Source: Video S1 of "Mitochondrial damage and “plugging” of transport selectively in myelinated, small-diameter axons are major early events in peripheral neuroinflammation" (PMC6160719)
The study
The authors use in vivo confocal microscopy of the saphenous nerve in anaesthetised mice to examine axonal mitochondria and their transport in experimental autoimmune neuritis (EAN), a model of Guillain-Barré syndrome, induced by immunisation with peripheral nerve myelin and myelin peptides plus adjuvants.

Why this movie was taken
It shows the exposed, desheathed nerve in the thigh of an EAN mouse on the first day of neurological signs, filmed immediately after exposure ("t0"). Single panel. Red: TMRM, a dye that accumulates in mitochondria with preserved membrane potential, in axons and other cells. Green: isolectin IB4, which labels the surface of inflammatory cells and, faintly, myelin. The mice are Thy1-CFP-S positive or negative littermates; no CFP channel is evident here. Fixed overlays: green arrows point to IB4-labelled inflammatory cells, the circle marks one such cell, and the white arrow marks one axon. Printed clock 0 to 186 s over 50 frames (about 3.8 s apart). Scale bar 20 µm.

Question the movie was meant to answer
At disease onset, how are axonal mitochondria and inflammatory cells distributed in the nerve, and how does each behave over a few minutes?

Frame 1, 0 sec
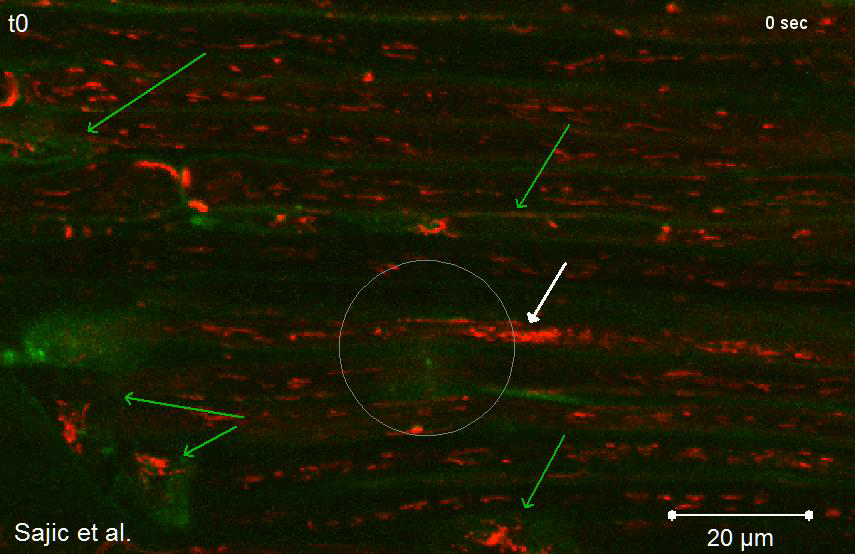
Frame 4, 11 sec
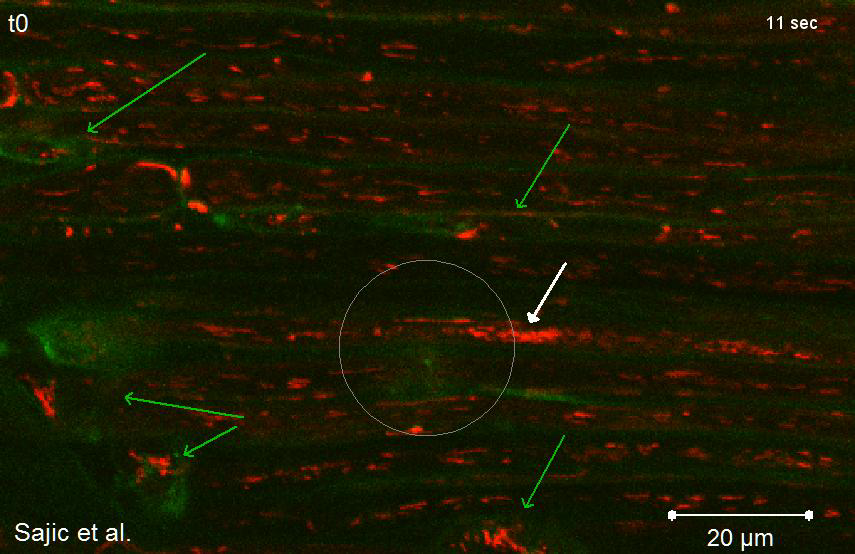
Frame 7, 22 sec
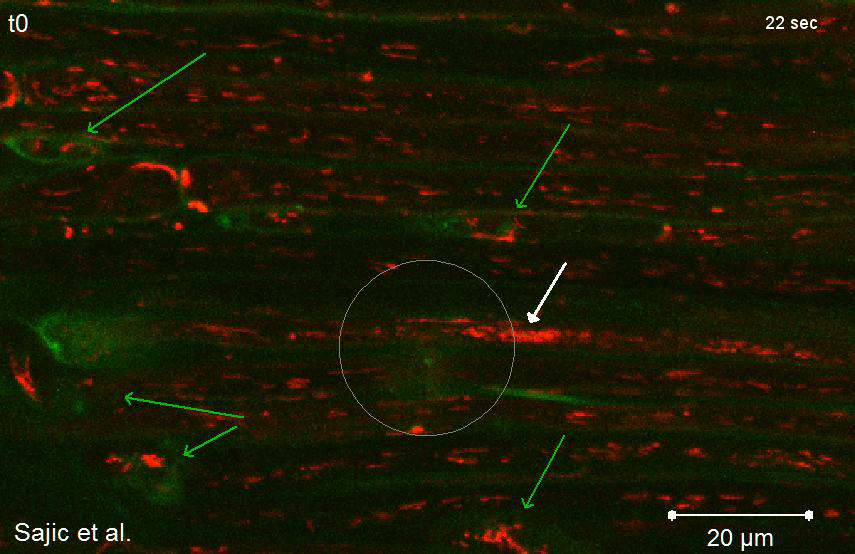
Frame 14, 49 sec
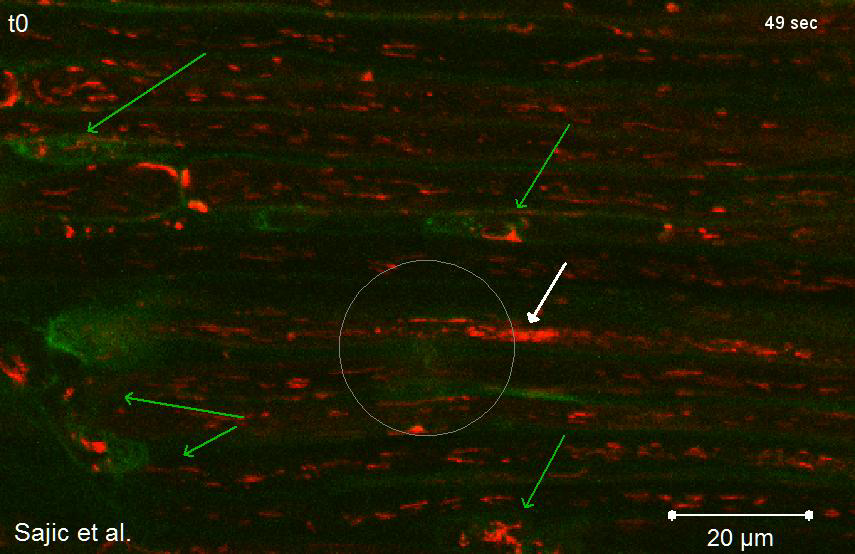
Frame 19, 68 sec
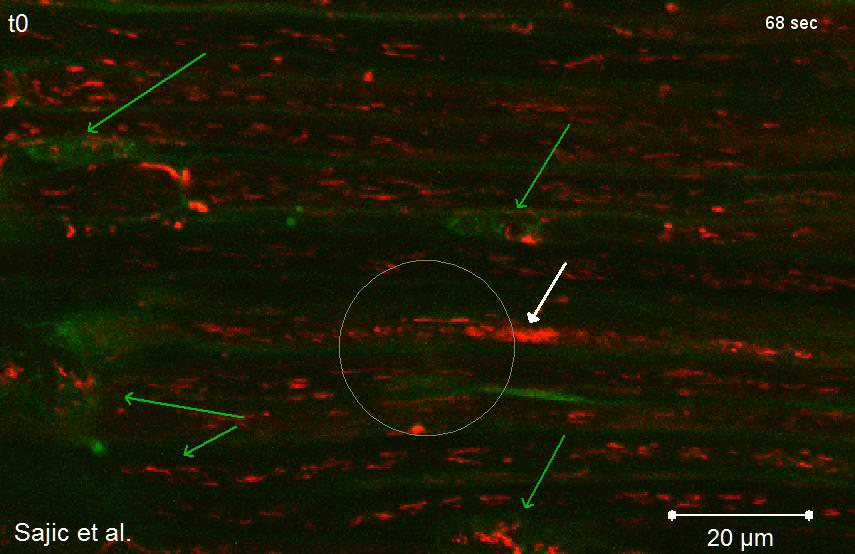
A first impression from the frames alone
Three inflammatory cells use the same gap in the same direction, one after another. Seen: the arrowed cell and the unarrowed cell behind it both travel along this gap in one direction from the start. After crossing the fibres, the lower-left cell turns into the entrance of the same gap (about 155-186 s) and goes the same way, although the opposite direction along the fibres seems possible. The upper-left cell creeps the same way in a neighbouring gap. Inference: a shared low-resistance track, a trail left by earlier cells, or a longitudinal chemoattractant gradient may guide them. The first cluster at the lower left heads the other way, so this is not a field-wide rule, and three cells could agree by chance.

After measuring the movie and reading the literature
Immune cells follow fibre gaps; direction is not fixed
In an inflamed mouse nerve, three of three immune cells seen in one narrow gap between fibres moved the same way within three minutes, but on separate stretches of it, and 40 minutes later the one clearly moving cell in the neighbouring gap went the opposite way.

What cannot be claimed comes first: one plane, three minutes and one nerve do not test whether cells reuse a trail or follow a cue, and no cue was measured.

The observation itself holds. Inflammatory cells crawl between fibres at the onset of autoimmune neuritis. In the gap beneath the upper fibres three of three cells go right. Arrowed cell A advances from x 435 to 715 px (about 13 µm/min). The rear of unarrowed cell B advances at about 12 µm/min until it fades, probably leaving the focal plane. Cell C crosses the fibres, reaches the left end of the gap by frame 35 and turns right, about 25 µm/min. Axons barely shift, so this is migration, not drift. In the neighbouring gap D creeps right and a fifth cell, E, follows it.

Two facts weaken a directed track. First, the observed stretches do not overlap: C about 27-165, B 190-323, A from about 363 on. None of three cells is seen where another had been. A shared lane is a fair inference from the continuous gap; a trail is not shown. Second, direction is fixed neither to cell nor place. C first moved left (154 to about 100), and G moved obliquely left. In Video S2, the same field 40 minutes later, the one clear mover in the upper gap, used rightward by D and E, goes left: red cluster 58 to 10, tail 133 to 3, without drift. The main gap holds no clear cell then, so it remains untested.

Sampling favours rightward cells: C enters about 5 µm from the left border, so a leftward turn would have gone unseen. Three agreeing cells have a two-sided chance of 0.25. Against my reading, five of five in the two upper gaps go right (p = 0.06, post hoc), and following occurs in both.

The best explanation, inferred, is contact guidance: gaps set the axis and polarised cells keep their heading. Confined Dictyostelium does this without a gradient, equally in both directions. One-way leukocyte tracks aided by CCR7 exist in spleen, so a transient cue is possible; rightward is probably distal, by a weak mitochondrial bias. Fixed EAN nerve showed no proximal or distal T cell preference.

The paper says the cells 'moved between individual fibers'; Fig. 1c,d are stills, Fig. 2 concerns mitochondria, and nothing I read gives direction or reuse. What is new is small: live cells in succession in two endoneurial gaps of one nerve.

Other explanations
1. Longitudinal chemoattractant gradient, transient or local, about 15%. For: 5 of 5 right in the two upper gaps; right is probably distal, from a weak rightward bias of axonal mitochondria (0.063±0.025 upper and 0.024±0.009 lower fibres at t0, 0.091±0.012 in S2; S3 and S5 with printed anterograde-right 0.030±0.008 and 0.387±0.014; S4 0.094±0.015; shuffled 0.010±0.014). Against: the leftward first leg of C, G, and the reversed mover 40 min later, though long exposure could itself change cues.
2. Trail or following (matrix opened or chemokine left by a leader), about 10%. For: B behind A, E behind D, C later. Against: 0 of 3 main-gap paths overlap, B leaves the plane, and S2 shows opposite travel in the neighbouring gap.
3. Common entry on the left (for example a vessel; an oblique wall-like line lies at lower left in both movies), cells dispersing away, about 5% as main cause. Vessel identity not shown.
4. Tissue drift or flow: excluded; axons stay registered while cells differ in speed and direction.

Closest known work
PMC6160719 (opened, source): same cells, movement between fibres stated; direction and shared gap not analysed.
PMC4262208 (opened passages), nearest mechanism: Dictyostelium in 10 µm channels becomes persistently unidirectional without a gradient, in about a quarter of cells, about equally with and against flow. Same: confinement gives persistence without a shared cue. Differs: amoeba in vitro.
PMC7237890 (opened passages): T cells in spleen share perivascular tracks and move one way, CCR7 promoting it. Same: shared tracks with common direction. Differs: organ, cell type, a tested chemokine role.
PMC6090976 (opened passages): T cells in rat EAN nerve, fixed sections, no proximal or distal preference. Differs: no live migration.
PMC9038224, PMC12140350, PMC10557721 (search abstracts only): neutrophils not bound to set paths, pioneer cells at a deformable interface, T cell contact guidance.
Left as new: only the live description of cells one after another in endoneurial gaps (3 cells in one gap, 2 in the next). My ten-search limit found no earlier live report of that; this is not proof of absence.

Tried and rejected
Drift and repeated frames: rejected. Gap occupancy by a global threshold was too noisy and was replaced by local-background extents. Mitochondrial direction by FFT recovered a synthetic right-mover (1.0), but the t0 bias is weak, so 'distal' is only probable. Cells in the main gap in S2: none clear, so reversal in that gap is untested. Lower S2 cells are mixed: one right then partly back (625 to 732 to 711), one left (222 to 185), one nearly stationary along x.

